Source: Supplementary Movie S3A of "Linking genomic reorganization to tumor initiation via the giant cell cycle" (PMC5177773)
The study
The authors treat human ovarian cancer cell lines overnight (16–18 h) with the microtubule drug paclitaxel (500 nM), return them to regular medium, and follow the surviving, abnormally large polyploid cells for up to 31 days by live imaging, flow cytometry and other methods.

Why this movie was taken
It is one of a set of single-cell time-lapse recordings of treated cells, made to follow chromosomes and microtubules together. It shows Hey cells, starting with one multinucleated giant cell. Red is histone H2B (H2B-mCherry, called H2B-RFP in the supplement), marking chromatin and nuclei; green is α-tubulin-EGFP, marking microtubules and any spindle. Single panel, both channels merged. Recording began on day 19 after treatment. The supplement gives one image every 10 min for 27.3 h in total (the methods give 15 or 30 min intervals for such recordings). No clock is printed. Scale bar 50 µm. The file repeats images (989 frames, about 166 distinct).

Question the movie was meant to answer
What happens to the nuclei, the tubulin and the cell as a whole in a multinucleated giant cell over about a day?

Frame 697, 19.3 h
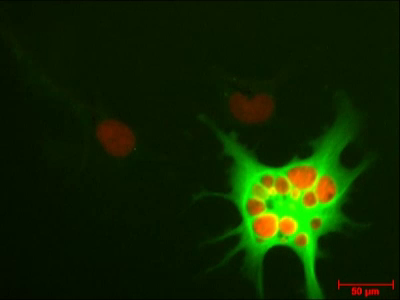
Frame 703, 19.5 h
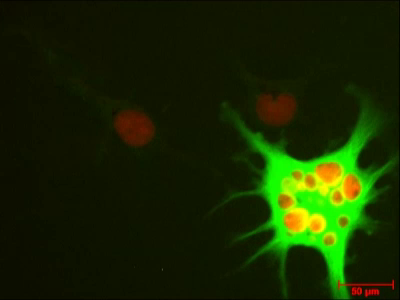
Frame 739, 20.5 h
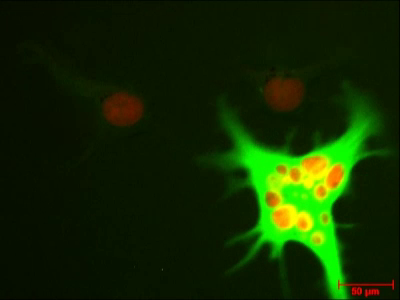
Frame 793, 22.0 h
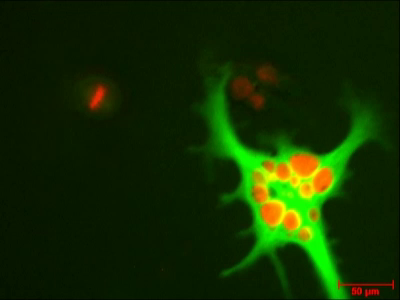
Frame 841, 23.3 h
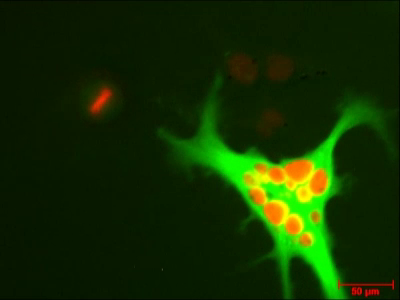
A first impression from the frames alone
Apparent sisters enter mitosis together but leave by different routes. Seen: the two cells carry equal H2B after separating and re-enter mitosis within an hour of each other, about 18 h later. One exits into three masses within about an hour of its plate; the other keeps a tilting plate from about 21.8 to 23.5 h, then divides evenly in two. Established: a delayed anaphase can mean that the spindle checkpoint is unsatisfied, and extra centrosomes can be clustered into two poles during such a delay. Inference: the sisters may have inherited different centrosome numbers, or the slower cell may have used its delay to cluster extra poles. This pair would be a natural test of whether delay protects against multipolar division.

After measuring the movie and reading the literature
Apparent sisters: quick three-way, slow two-way division
In one film, two cells that appear together beside a drug-induced giant cancer cell, probably newborn sisters, divide again about 18 hours later, one quickly into three unequal parts and the other after about twice as long into two near-equal halves, and the film cannot show why.

What cannot be tested comes first. The film carries no centrosome marker, and tubulin in the two cells is too dim to show poles. Neither cause offered by the first reader, unequal centrosome inheritance or clustering during a delay, can be decided.

What is seen, in one pair of one, is clear. The right cell's nucleus breaks down 50 minutes before the left's. It forms a plate, splits about 50-60 minutes after breakdown, and gives three unequal masses (about 45:32:23%). The left holds a plate and divides at about 110 minutes into near-equal halves. The first reader's "tilting plate" is no mark of the slow cell: the fast one turned more.

The counts elsewhere speak against a general rule. The only comparable pair, in Movie S13, divided in two on both sides. In untreated Movie S1, four of four mitoses were bipolar, lasting about 36 to 228 minutes by eye. A 110-minute mitosis is thus unremarkable, and a short one does not predict a three-way split. Published multipolar metaphases are usually prolonged (PMC2289843), opposite to this pair.

Are they sisters? Probably. A bar at the giant's edge gives way to two bright bars, then to compact masses that spread and dim. Once apart, their H2B matches within 1%, though it drifts to 15% apart by the next mitosis and is no DNA gauge. The giant's red does not fall when they leave, which argues against the paper's account of two nuclei budding from it. Three results weaken my reading. The inner bar overlies a giant nucleus; no separate mother was seen; and the window lacked nearly all of the pair's red beforehand, even while the bar was visible, which a mother in view should have supplied. Clipping, focus or a change of display gain might explain that, but I did not test gain across that image. I put sisterhood at about 75%.

The right nucleus was notched and 37% larger in outline hours before mitosis, at near-equal H2B; its meaning is unknown.

The two- versus three-way outcome is already in the paper's text, Figure 2c and movie legend. Supplementary Figure S1 and the full text were not opened. The nearest work opened, PMC7250578, shows that tetraploid cells can give sisters unequal centrosome numbers. What remains new is the timing and matched H2B of one pair, and a doubt about whether this printed example of budding is budding. Filming births and next divisions of many pairs with a centrosome marker would settle both: equal inheritance in split pairs would refute the favoured mechanism.

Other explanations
These are not all mutually exclusive.
(1) The slow cell clustered extra poles during its delay, about 15%. For: longer metaphase, even halves. Against: one lagging mass for an image, then a single compact plate; no multipolar stage at 10-min sampling. Plate shape cannot decide it, because the tripolar cell also showed a single bar.
(2) Delay protects against tripolar exit, about 10%. Counts against: in untreated S1, 4 of 4 mitoses ended in two, taking about 36-48, 60, 72 and 228 min, so three of four were about as quick as, or close to, the tripolar cell yet still bipolar (by eye, 12-min sampling; the 60 and 72 min cases from small overview images only).
(3) Ordinary variation in metaphase length, about 50% as the account of the left cell's delay: 110 min lies within that untreated range.
(4) Pole splitting, light damage or another accident in the right cell alone, about 20%; untested.
(5) The paper's sequential budding of two nuclei from the giant, about 15-20%. For: they emerge from over or under the giant, and no separate mother is seen. Against: compaction then spreading, equal H2B, and the giant's red not falling.
(6) Unrelated cells, or cells moving into focus from above the giant, about 5-10%. For: the unexplained rise in red. Against: simultaneous compact masses and near-synchrony.
(7) Display or splice artefact producing the second mitoses, under 3%: even intervals and both files agree.

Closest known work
Nearest opened: PMC7250578 (Baudoin 2020; passages read). In newly formed tetraploid cells, bipolar divisions can cluster centrosomes 3:1 so sisters inherit different numbers; multipolar divisions share DNA unevenly. Same: proposed mechanism, uneven thirds. Differs: centrosomes were seen there; not paclitaxel; no next-mitosis comparison of both sisters in the passages read.
PMC2289843 (Gisselsson 2008; passages read): multipolar metaphases are usually prolonged, DNA is shared unequally and chromatid separation is unsynchronised. Same: unequal thirds. Differs: here the tripolar cell was faster, in one pair.
Abstracts only, not opened: PMC3208627, PMC11287020, PMC13267767 (lineages after genome doubling), PMC11296703 (checkpoint delay required for bipolar division without centrosomes).
Left as new: only the timing and matched H2B of one split pair, and the reading of its origin as mitosis rather than budding.

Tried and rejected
Poles or tubulin foci in green: none resolved in either cell, so absence means nothing. H2B total as a DNA gauge: fails, does not double. Tilt as a mark of the slow cell: came out against. 110 min as abnormal: not supported by untreated cells. Short mitosis as a sign of tripolar exit: against, 4 of 4 untreated mitoses bipolar including short ones. A second split pair: none, S13 both bipolar. S2 is a giant's own multipolar mitosis. S5A has one faint cell dividing in two. Red budget as proof of a mitotic mother: incomplete; it shows the giant's red did not fall but leaves the mother's red unaccounted for.
Not run: gain check across image 21 with a reference nucleus; Supplementary Figure S1; full text; remaining movies.

